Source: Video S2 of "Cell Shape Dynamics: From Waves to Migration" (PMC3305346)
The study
The authors film single Dictyostelium discoideum amoebae, extract each cell's outline with an active-contour (snake) algorithm, and measure how local shape and local boundary motion change over time, in cells on a surface and in cells with little or no surface contact.

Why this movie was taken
It shows the boundary labelling for one starved, self-aggregating wild-type (AX3) cell migrating on a surface. The cytoplasm is dyed with CellTracker Green and shown in grey (confocal fluorescence, 40× objective). The red line is the computed outline. It always has 400 points, matched one-to-one between successive frames so as to minimise total point displacement. Coloured dots mark every 50th point (red is 0, orange is 50, and so on round the outline). The dots are computed labels, not physical marks on the membrane, and their spacing changes with the perimeter. Single panel, no printed clock; one frame every 4 s, about 22 min in total. Red scale bar 5 µm.

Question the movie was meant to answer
How do the cell's outline and position change during migration, and where along the numbered boundary do local shape changes occur?

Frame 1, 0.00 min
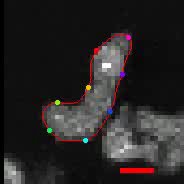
This is a starved Dictyostelium amoeba at the stage when cells aggregate by relaying cAMP pulses and crawling up the gradient. Such cells are known to polarise: Arp2/3-driven actin polymerisation pushes out pseudopods at the front, while myosin II and cortical tension hold in the flanks and retract the rear. New pseudopods often split from an existing front, alternating left and right, so protrusions and curvature can travel back along the sides as the cell advances. The experiment asks where along the boundary such shape changes start and how they move. The dye fills the cytoplasm, so it reports cell shape but not actin, myosin or cAMP.

At the start the cell is already elongated, roughly 20 µm along its bent axis and about 5 µm wide, as expected of a developed, polarised cell. It is sharply bent: a narrow arm ends near point 350, a blunter lobe lies around points 100–150, and the flank between points 50 and 100 is concave. The bend probably records a recent turn or two competing protrusions, but one frame cannot say which end leads. The brightest spots inside are perhaps dye concentrated in vesicles. Other labelled cells lie close by, one almost touching the outer flank, so contact or local signalling could influence its path, whereas the ground beside the concave flank is open.

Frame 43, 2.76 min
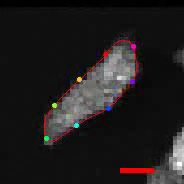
The cell is now crawling with the end near point 350 as its front and points 150–200 as its tail, which settles which end leads. The view follows the cell, so its advance shows as its neighbours falling away behind the tail. Within the first half minute the blunt lobe at points 100–150 is drawn in and the body straightens. The lobe was either a losing pseudopod or an old rear swung to one side; myosin II contraction probably helped pull it in.

The front then swings rather than extending straight: narrow at 0.9 min, broad at 1.4, hooked to one side by 1.8, consistent with successive pseudopods. A concavity behind that hook, near points 250–300, lies nearer 250 by 2.3 min and has almost flattened by 2.8, as expected if the body moves past a bend laid down at the front.

A neighbour meets the tail at about 0.9–1.4 min, then separates. Aggregating cells often follow head to tail, but this link does not last.

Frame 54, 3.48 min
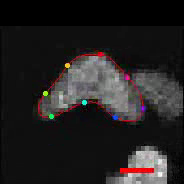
The amoeba makes a sharp turn by building a new front on the side of the old one. Until about 3.0 min the tip between points 350 and 0 still advances. A corner then pushes out near point 300 at 3.15 min and grows into a broad lobe between points 250 and 300, roughly at right angles to the old axis. The former tip stops advancing and becomes the outer shoulder of the bend, as if actin assembly had shifted sideways; the dye cannot show this directly.

Between the new front and the body, a concavity appears near point 250 by 3.22 min and lies closer to 200 by 3.48, so the bend shifts rearward along the inner flank. The tail near point 150, tapered at 3.22 min, shortens by about 3 µm in 16 s, probably by myosin II contraction.

A neighbour closes from about 4 µm away at 2.96 min to about 2 µm at 3.15, then touches or nearly touches the cell between points 300 and 350 from 3.22 min, while the lobe is still growing. The protrusion therefore began without contact, but contact could have steered its later growth, which passes beside that cell rather than into it. A diffusible signal could do the same.

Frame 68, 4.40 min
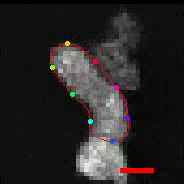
The amoeba finishes one turn and begins another, reaching a neighbour that now lies ahead. The lobe made in the first turn stays the front, near points 250–300. The old tail at points 100–150 is drawn in, and by 4.40 min the former outer shoulder, points 50–100, has become the rear, probably through myosin II contraction. The inner concavity shifts from just ahead of point 200 to near 150 by 3.94 min, then fades as the body straightens into a rod.

Dim cytoplasm bridges the gap to the bright neighbour at 4.27 min, outside the computed outline. By 4.40 min the front fills that space and touches it, so the bridge was probably a new pseudopod and the outline's sudden advance partly catches up with it. A fresh concavity forms near point 200. Both turns bend the same way, unlike simple left-right alternation, which suggests guidance. In other work, aggregating cells follow cAMP released from a leader's rear; the dye cannot test that here.

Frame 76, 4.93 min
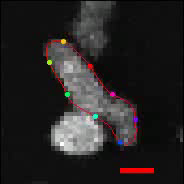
The amoeba gets past the neighbour blocking its path by building a new front to one side of it. Forward advance into the neighbour stalls, and by 4.60 min faint cytoplasm pushes out from the free corner between points 250 and 300. This pseudopod is about 5 µm long by 4.73 min, thin and dim at first, then wider and brighter by 4.86 as cytoplasm fills it. Actin assembly probably led and cortical contraction behind helped drive the filling. The tip then hooks round the neighbour, giving the body an S-bend by 4.93 min.

The outer concavity starts between points 300 and 350 and lies close to 350 by 4.93 min; a new inner one forms between 200 and 250. The rear at points 50–100 keeps following, gaining roughly 5 µm on both neighbours.

The inner concavity noted at 4.40 min is lost, so that second same-way turn was not sustained. The bypass, with the neighbour now compact and rounded, also weakens the leader-following idea. Contact may have suppressed protrusion locally, but a shifting external signal could also explain this.

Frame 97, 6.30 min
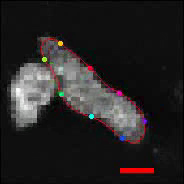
The amoeba keeps its general heading but zigzags, making two opposite turns in about a minute. First it extends the hooked front past the neighbour as a narrow tip at 5.12 min, which widens into a broad lobe by 5.65 while the rear thins, so cytoplasm is moving forward, probably helped by rear contraction. A new protrusion then leaves the opposite corner near point 300 by 5.84 min. The old lobe corner near point 200 becomes a shoulder and flattens, leaving a nearly straight rod by 6.30. This back-and-forth fits alternating pseudopods better than the earlier same-way turns did.

The inner concavity shifts from near point 200 to near 150, then between 100 and 150, staying against the neighbour as the body slides past. Contact may help maintain it. A fresh outer concavity appears between 300 and 350 with the second turn, reaches 350 and weakens without any cell touching it, so contact is not required for this rearward shift.

The neighbour, rounded before, sends out its own pseudopod from about 5.65 min, away from the contact, and elongates.

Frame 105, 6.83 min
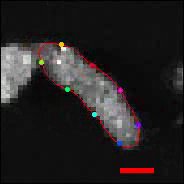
The amoeba now bends its front back toward the inner side, reversing its last turn while keeping its length near 20 µm. The whole front advances at first, and the side near point 300 moves outward by about 2 µm until 6.57 min. It then stops while the inner part near 250 keeps advancing, about 4–5 µm in all, so the rod curves gently. This is steering of an existing front, with no separate pseudopod splitting off, and it continues the zigzag. The slight concavity behind the front, near points 200–250, gives way to one between 150 and 200, while the outer flank near 350 becomes convex, again a bend moving rearward as the cell advances.

The thin rear becomes blunt and fuller by 6.76 min, and the neighbour shifts from the flank to behind the tail. A gap then opens between them, though dim material still joins them at 6.83, perhaps a trailing strand of cytoplasm.

A dark patch between points 100 and 150 grows until about 6.6 min and disappears by 6.76. By 6.57 it is as dark as empty ground and opens onto the gap beside the neighbour, so a notch bridged by the outline fits better than an emptying contractile vacuole, and the earlier contact-side concavity is less certain.

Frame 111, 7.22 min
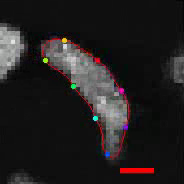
The amoeba sharpens its inward turn by growing a new, narrower pseudopod from the inner corner of its front. Until about 7.03 min the blunt front hardly advances. Dim cytoplasm then emerges near point 250 at 7.03–7.09 min and lengthens by about 4 µm by 7.22, while the rest of the old front becomes a rounded shoulder between points 300 and 350. The gentle steering seen before has become a distinct protrusion, turning the same way again instead of alternating. The extension is dimmer than the body, probably because it is thin or rich in actin that excludes organelles, and is not yet filled. A new inner concavity forms behind it, between points 200 and 250.

The rear follows, and the gap to the neighbour widens to about 2 µm, so the dim bridge did not hold them together. Near point 50 a dark patch appears at 7.09 min, is clear at 7.16 and is gone by 7.22. A rim of dim cytoplasm surrounds it, unlike the earlier patch that opened onto the gap, so a contractile vacuole fits better here. In other work this organelle sits at the rear of migrating cells and empties there [PMC9344532], though the dye cannot identify it.

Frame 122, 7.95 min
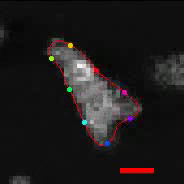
The amoeba splits its front, putting out a second pseudopod on the side opposite its last turn. Until about 7.6 min the narrow inner pseudopod fills with brighter cytoplasm and widens into a proper front, while the concavity between points 200 and 250 flattens and the inner flank straightens. The outer flank near point 300 hollows slightly. A dim bulge then appears between points 300 and 350 at about 7.8 min and reaches roughly 3 µm by 7.95, leaving a sharp notch between points 250 and 300. The older front draws back by 1–2 µm, as if the two were competing for actin-building machinery or membrane.

Growth over several frames fits an actin-driven pseudopod better than a bleb, which usually inflates within about a second, but the dye cannot decide. The new arm emerges on the side where a neighbour lies about 4 µm away, yet points past that cell rather than straight at it. A local signal is possible; contact is not visible. The tail narrows and leaves its former neighbour about 4 µm farther behind.

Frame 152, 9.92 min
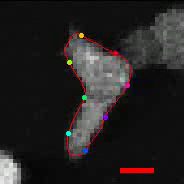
The amoeba settles its split front in favour of the newer pseudopod, then abandons that heading for a sharp inward turn. By 8.27 min the arm with point 300 at its tip has lengthened and the older one has shrunk to a corner near point 200, consistent with competition for a limited protrusive supply. The notch between the arms shifts from points 250–300 to 200–250, then to 200 by 8.60 min, and is gone by 9.26. A lobe near point 250 then broadens the front.

Between 9.26 and 9.59 min a narrow pseudopod grows from that inner corner, reaching about 8 µm by 9.92, while the former front becomes an outer shoulder near point 350. The new inner concavity moves from points 150–200 to 150 as the rear shortens, probably by myosin II contraction.

The outer neighbour is about 1 µm away before the turn and meets the shoulder by 9.92 min. Turning away weakens the idea that it attracts this cell; local inhibition, or a signal from the bright cell now ahead, remains possible.

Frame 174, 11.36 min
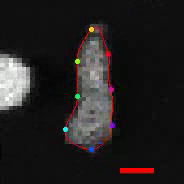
The amoeba completes its inward turn, then turns back the other way by building a front on the outer corner of its tip, resuming the zigzag. Until 10.38 min the rear at points 50–100 narrows and the inner concavity moves from 150 to between 100 and 150, then near 100. By 10.64 min a narrow tip points forward at 250, with a new hollow near 300, while the former front swells into a shoulder between 150 and 200.

That shoulder lies near 150 by 10.90 min, between 100 and 150 by 11.10, and is gone by 11.36. It stays roughly level with the bright neighbour, suggesting a bend nearly fixed to the ground while the cell slides past. The neighbour falls behind without contact, weakening the idea that it attracts this cell.

A dim speck detaches from the rear by 10.38 min and is left behind, probably a torn-off adhesive strand. The front finally broadens, with a new corner near 200.

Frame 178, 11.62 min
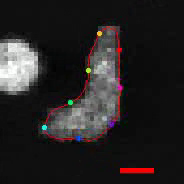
The amoeba turns the corner at point 200 into its new front, bending almost at right angles into an L. Growth comes in two phases. In the first 8 s the tip tapers and advances about 4 µm relative to the bright neighbour. It then slows while the lobe blunts, widens and brightens as cytoplasm fills it, probably after actin assembly has led the way and helped by cortical contraction behind.

Meanwhile the old front at point 250 gains under 1 µm and its far corner becomes an outer shoulder near point 300, as if protrusive activity had moved from one side to the other. The inner concavity deepens, moving from just ahead of point 150 to between 100 and 150. The narrow rear follows by roughly 2–3 µm.

The lobe passes ahead of the neighbour across a gap of about 4 µm, so contact did not start this turn. It does swing toward that cell's side, so a diffusible cue stays possible, but an alternating pseudopod explains it equally well.

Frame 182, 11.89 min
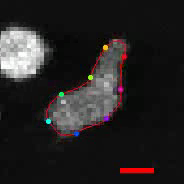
The amoeba now converts its new lobe into forward movement by hauling in its tail, shortening by about 3 µm. Relative to the bright neighbour, which holds its place, the tail gains about 1 µm by 11.76 min, then about 2.5 µm in the next 8 s. This acceleration fits adhesions yielding progressively under myosin II tension, though the dye shows neither. Displaced cytoplasm probably helps broaden the lobe.

The front gains only about 1 µm and stalls by 11.89 min. Its leading corner now lies between points 200 and 250, on the side away from the neighbour, so the sharp turn is partly relaxed. The gap to that cell stays near 4 µm, which shows neither attraction nor avoidance.

The inner concavity becomes shallower and reaches point 100, while the outer shoulder moves from 300 toward 350. Both stay nearly level with the neighbour, again suggesting bends fixed to the ground as the cell slides past.

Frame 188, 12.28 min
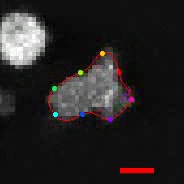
The amoeba stalls at its leading lobe and starts a competing protrusion from the outer shoulder behind it. Measured against the bright neighbour, the front at points 200–250 stays almost in place while the tail near point 50 is drawn in steadily by about 3–4 µm, leaving a compact body. Myosin II contraction probably drives this retraction, and the displaced cytoplasm may add pressure against the shoulder.

From about 12.15 min, dim cytoplasm bulges between points 300 and 350, extending roughly 2 µm by 12.28. Growth over several frames favours an actin-driven pseudopod over a bleb. It points well away from the stalled lobe, yet it rises from the remnant of the earlier front, so some protrusive activity may have persisted there. New concavities mark its two sides, between 250 and 300 and near 0–350.

The inner concavity, now between 50 and 100, remains level with the neighbour, again fitting a ground-fixed bend. A dim cell lies about 5 µm beyond the stalled front, so contact did not stop it.

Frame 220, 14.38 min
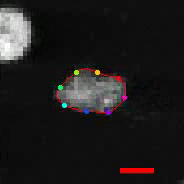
The amoeba resolves its competing protrusions without resuming travel, and by the end its body has temporarily lost its clear front–rear polarity. First the bulge between points 300 and 350 fills with brighter cytoplasm and widens. Between 12.61 and 13.00 min it advances about 2 µm relative to the bright neighbour, while the old tail at point 50 collapses to a low shoulder. The deep notch between points 250 and 300 is erased rather than passed rearward, leaving a short rod lying across the former axis.

The new end's outline then holds still while the stalled lobe at points 150–200 slowly withdraws by nearly 4 µm, shortening the cell from about 14 to 10 µm. Myosin II and cortical tension probably pull the body together. From about 13.8 min, however, very faint material gathers on the ground beyond point 350 and slowly strengthens, with nothing similar beyond the withdrawing lobe. It may be a thin or out-of-focus extension, so protrusion may not have stopped entirely. The outlined area falls by about a third, but the neighbour's does not, favouring rounding up or partial lifting over focus drift; the outline also omits the faint material. In other work, a cAMP rise makes cells "cringe" within tens of seconds; this slower contraction could equally be a pause between pseudopods.

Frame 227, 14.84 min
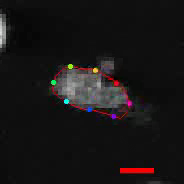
The amoeba ends its pause by reversing: the former leading lobe is now drawn in as a rear, and a new front forms at the opposite end. Measured against the bright neighbour, the end at points 150–200 withdraws about 2 µm by 14.58 min while the outlined end near 350 holds nearly still, so the body shortens to about 9 µm. That far outline then jumps forward by roughly 2.5 µm within one frame, and continues more slowly as the old lobe retracts further. The jump partly catches up with faint material that already lay beyond point 350, so a thin or out-of-focus extension probably preceded it. Retraction and extension therefore overlap, and the movie does not show that contraction came first. Cytoplasm flowing into that extension would explain why it brightens as the rear comes in.

Faint cytoplasm still lies beyond point 350 at the end. A separate dim patch near points 0–50 appears by 14.51 and brightens almost in place, outside the outline. It may be a second pseudopod reaching down into focus, which would fit a partly lifted cell, or part of another cell. The outline bridges the notch beside it and the dim corner near 300, so curvature there is unreliable.

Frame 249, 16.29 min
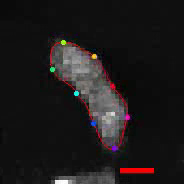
The amoeba recovers its polarity by choosing between two new pseudopods, then stretches into a travelling rod. By 15.10 min the dim patch near point 50 is joined to the body by brighter cytoplasm, so it belonged to this cell, as did probably the faint material beyond 350. The side pseudopod persists as a corner until 15.30, with a notch near point 0, but is absorbed into a smooth flank by 15.56 as the end near 300 extends. This again fits competition for protrusive machinery.

The cell lengthens from about 12 to 17 µm between 15.30 and 15.83 min, then more slowly to about 18 µm while its middle narrows. Its outlined area is larger than during the pause, supporting respreading after partial lifting. The inner concavity moves from 250–300 to 200–250, and the outer one from 350–0 to near 0, both rearward.

A bright cell now lies about 3 µm ahead. Attraction is possible, but the turn began well before they came this close.

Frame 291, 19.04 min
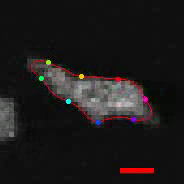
The amoeba reaches the cell ahead, then turns away from it by building a new front on the free side. It first pauses: between 16.29 and 17.21 min its outlined front gains under 1 µm while the rear comes in by about 5 µm, shortening the body from about 18 to 14 µm, probably through myosin II contraction. Faint material lies in the gap ahead, from one cell or both, and strengthens from about 17.3 min. By 17.47 a dim neck joins it to the body, and brighter cytoplasm fills the neck by 17.60. The outline leaps some 6–7 µm between 17.34 and 17.53, so it partly catches up with a thin or out-of-focus extension that had probably formed first.

By 17.67 min the cell lies alongside its neighbour, about 1 µm away, and has forked. The near branch, between points 250 and 300, then withdraws to a corner while the other, between 300 and 350, gains about 5–6 µm by 18.13, then slows and broadens as cytoplasm fills it. This fits competition for actin-building machinery. Turning away weakens attraction; close approach may have inhibited the near branch, but ordinary splitting could do the same.

The inner concavity moves from 350–0 to near 50, and the outer corner from 200–250 to 200 before flattening, as the cell travels past its bend. By 19.04 min the tail is narrow, and the front has a shoulder at 250 and dim cytoplasm beyond its opposite corner, perhaps the next pseudopod.

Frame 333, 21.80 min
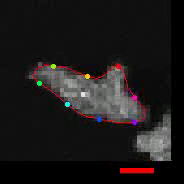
The amoeba keeps travelling by repeatedly splitting its front and choosing between the two corners. The dim cytoplasm noted at 19.04 min becomes a bright, tapered front by 19.50, confirming it as the next pseudopod. By 19.96 min that front is square, with corners near 300 and 350. The corner between 300 and 350, nearer 300, leads by 20.42 and dominates by 20.88, while the other softens to a shoulder near 0.

By 21.34 min a narrow pseudopod rises from that side, between points 350 and 0. It projects roughly 3 µm by 21.80, with 0 at its tip, and the notch behind it shifts from near 0 to between 0 and 50. This label shift fits a protrusion displaced rearward as the body advances. The older front still persists, so the competition is unresolved.

A neighbour ahead comes within about 1 µm by 21.80 without visible contact. The new branch, which began when that cell was still 3–4 µm away, points away from it, so local inhibition is possible. Ordinary alternation, perhaps from residual protrusive activity at the shoulder, would explain it equally well.

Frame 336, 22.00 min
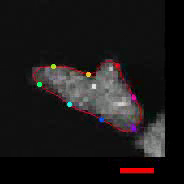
The amoeba swings its older front back toward the neighbour and meets it, while the newer side pseudopod stalls, so the split now favours the older branch without being settled. Measured against the fixed edge of the recorded field, the corner near point 300 gains roughly 2 µm sideways in 12 s. Dim, thin cytoplasm fills it, and the straight flank behind becomes slightly concave between 250 and 300. The tail follows by about 1 µm. The side branch gains almost no length but broadens and brightens, and the hollow between points 350 and 0 nearly fills, as expected if cytoplasm enters where actin-driven extension has probably slowed.

The branch tip moves from point 0 to between 0 and 50, and its rear notch moves close to 50. Both stay nearly fixed on the ground, again fitting a body sliding past its own bends.

The corner near 300 closes to within about 0.5 µm of the neighbour at 21.87–21.93 min, probably touching it, and only a narrow strip of dim material lies between them at 22.00. The older branch keeps growing this close to another cell, which weakens the local inhibition suggested earlier; attraction remains unproven.

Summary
This starved amoeba crawls by repeatedly choosing among pseudopods. In other work, actin assembly builds the front while myosin II and cortical tension retract the rear; the cytoplasmic dye shows only the resulting shape. New fronts mostly arose at corners or shoulders of earlier ones, as expected where splitting of existing pseudopods predominates [PMC2668753]. The cell turned sharply at about 3.1 min and bypassed a neighbour at 4.6–5.1. It then zigzagged, though some successive turns went the same way. Splits at 7.8–8.3 and 17.7–18.1 min ended with one branch growing as the other withdrew, consistent with competition for protrusive machinery. New extensions often began dim and thin, then filled with cytoplasm as the tail came in. From about 12 min the cell stalled, shortening to roughly 10 µm by 14.38 and losing clear polarity, while faint material gathered beyond its future front from about 13.8. By 14.84 it had restarted with its former leading lobe as the rear, and it was a travelling rod again by 16.29. It ends at 22.00 with an unresolved fork, its older branch almost or actually touching a neighbour. No consistent attraction to, or avoidance of, neighbours emerged.

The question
The movie answers this partly. Position changes by cycles of front extension and tail retraction, interrupted by turns and a pause. Outward changes start mainly at the current front or its shoulders, usually between points 200 and 350 or near 0; inward changes concentrate at the rear, usually between 50 and 200. Concavities form behind new protrusions and shift toward the tail (3.22–3.94, 9.92–10.38, 11.62–12.28 min). No label permanently marks front or rear: compare 0.00, 11.36 and 22.00. The reversal (14.38–14.84) shows the former leading lobe becoming the rear. Precise local motion remains uncertain because labels slide with perimeter, and the outline sometimes missed dim pseudopods and then jumped onto them (4.27–4.40, 14.51–14.84, 17.34–17.53).

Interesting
First, bends stayed nearly fixed on the ground while the body slid past (10.64–12.28 min, again at 22.00). The neighbour used as a reference moved by no more than about 0.6 µm over 11.0–14.4 min, so I am fairly confident of the observation. Flank shape may be laid down at the front and held by adhesion. Adhesion is less certain as the cause, because a companion movie shows a cell held only at one end still forming bends along its free length. Fixed beads with interference reflection imaging, and talin-null cells, would test this.

Second, the cell shortened and its outlined area shrank before it reversed (12.3–14.8 min). The shape change is clear; the cause is not. It could be a cAMP-induced cringe, partial lifting or a gap between pseudopods. Faint material beyond the future front before the outline jumped means that contraction need not have come first. Z-stacks with myosin II, actin and cAMP reporters, plus controlled cAMP pulses, could separate these.

Third, dark patches near the rear grew and vanished by 6.76 and again by 7.22 min. The first opened onto the gap beside a neighbour and was more likely a notch bridged by the outline. The second was enclosed by a dim rim and could be a contractile vacuole, which in other work sits at the rear and empties there [PMC9344532]. Confidence is low. A vacuole marker such as dajumin-GFP, with osmotic shifts, would test it.

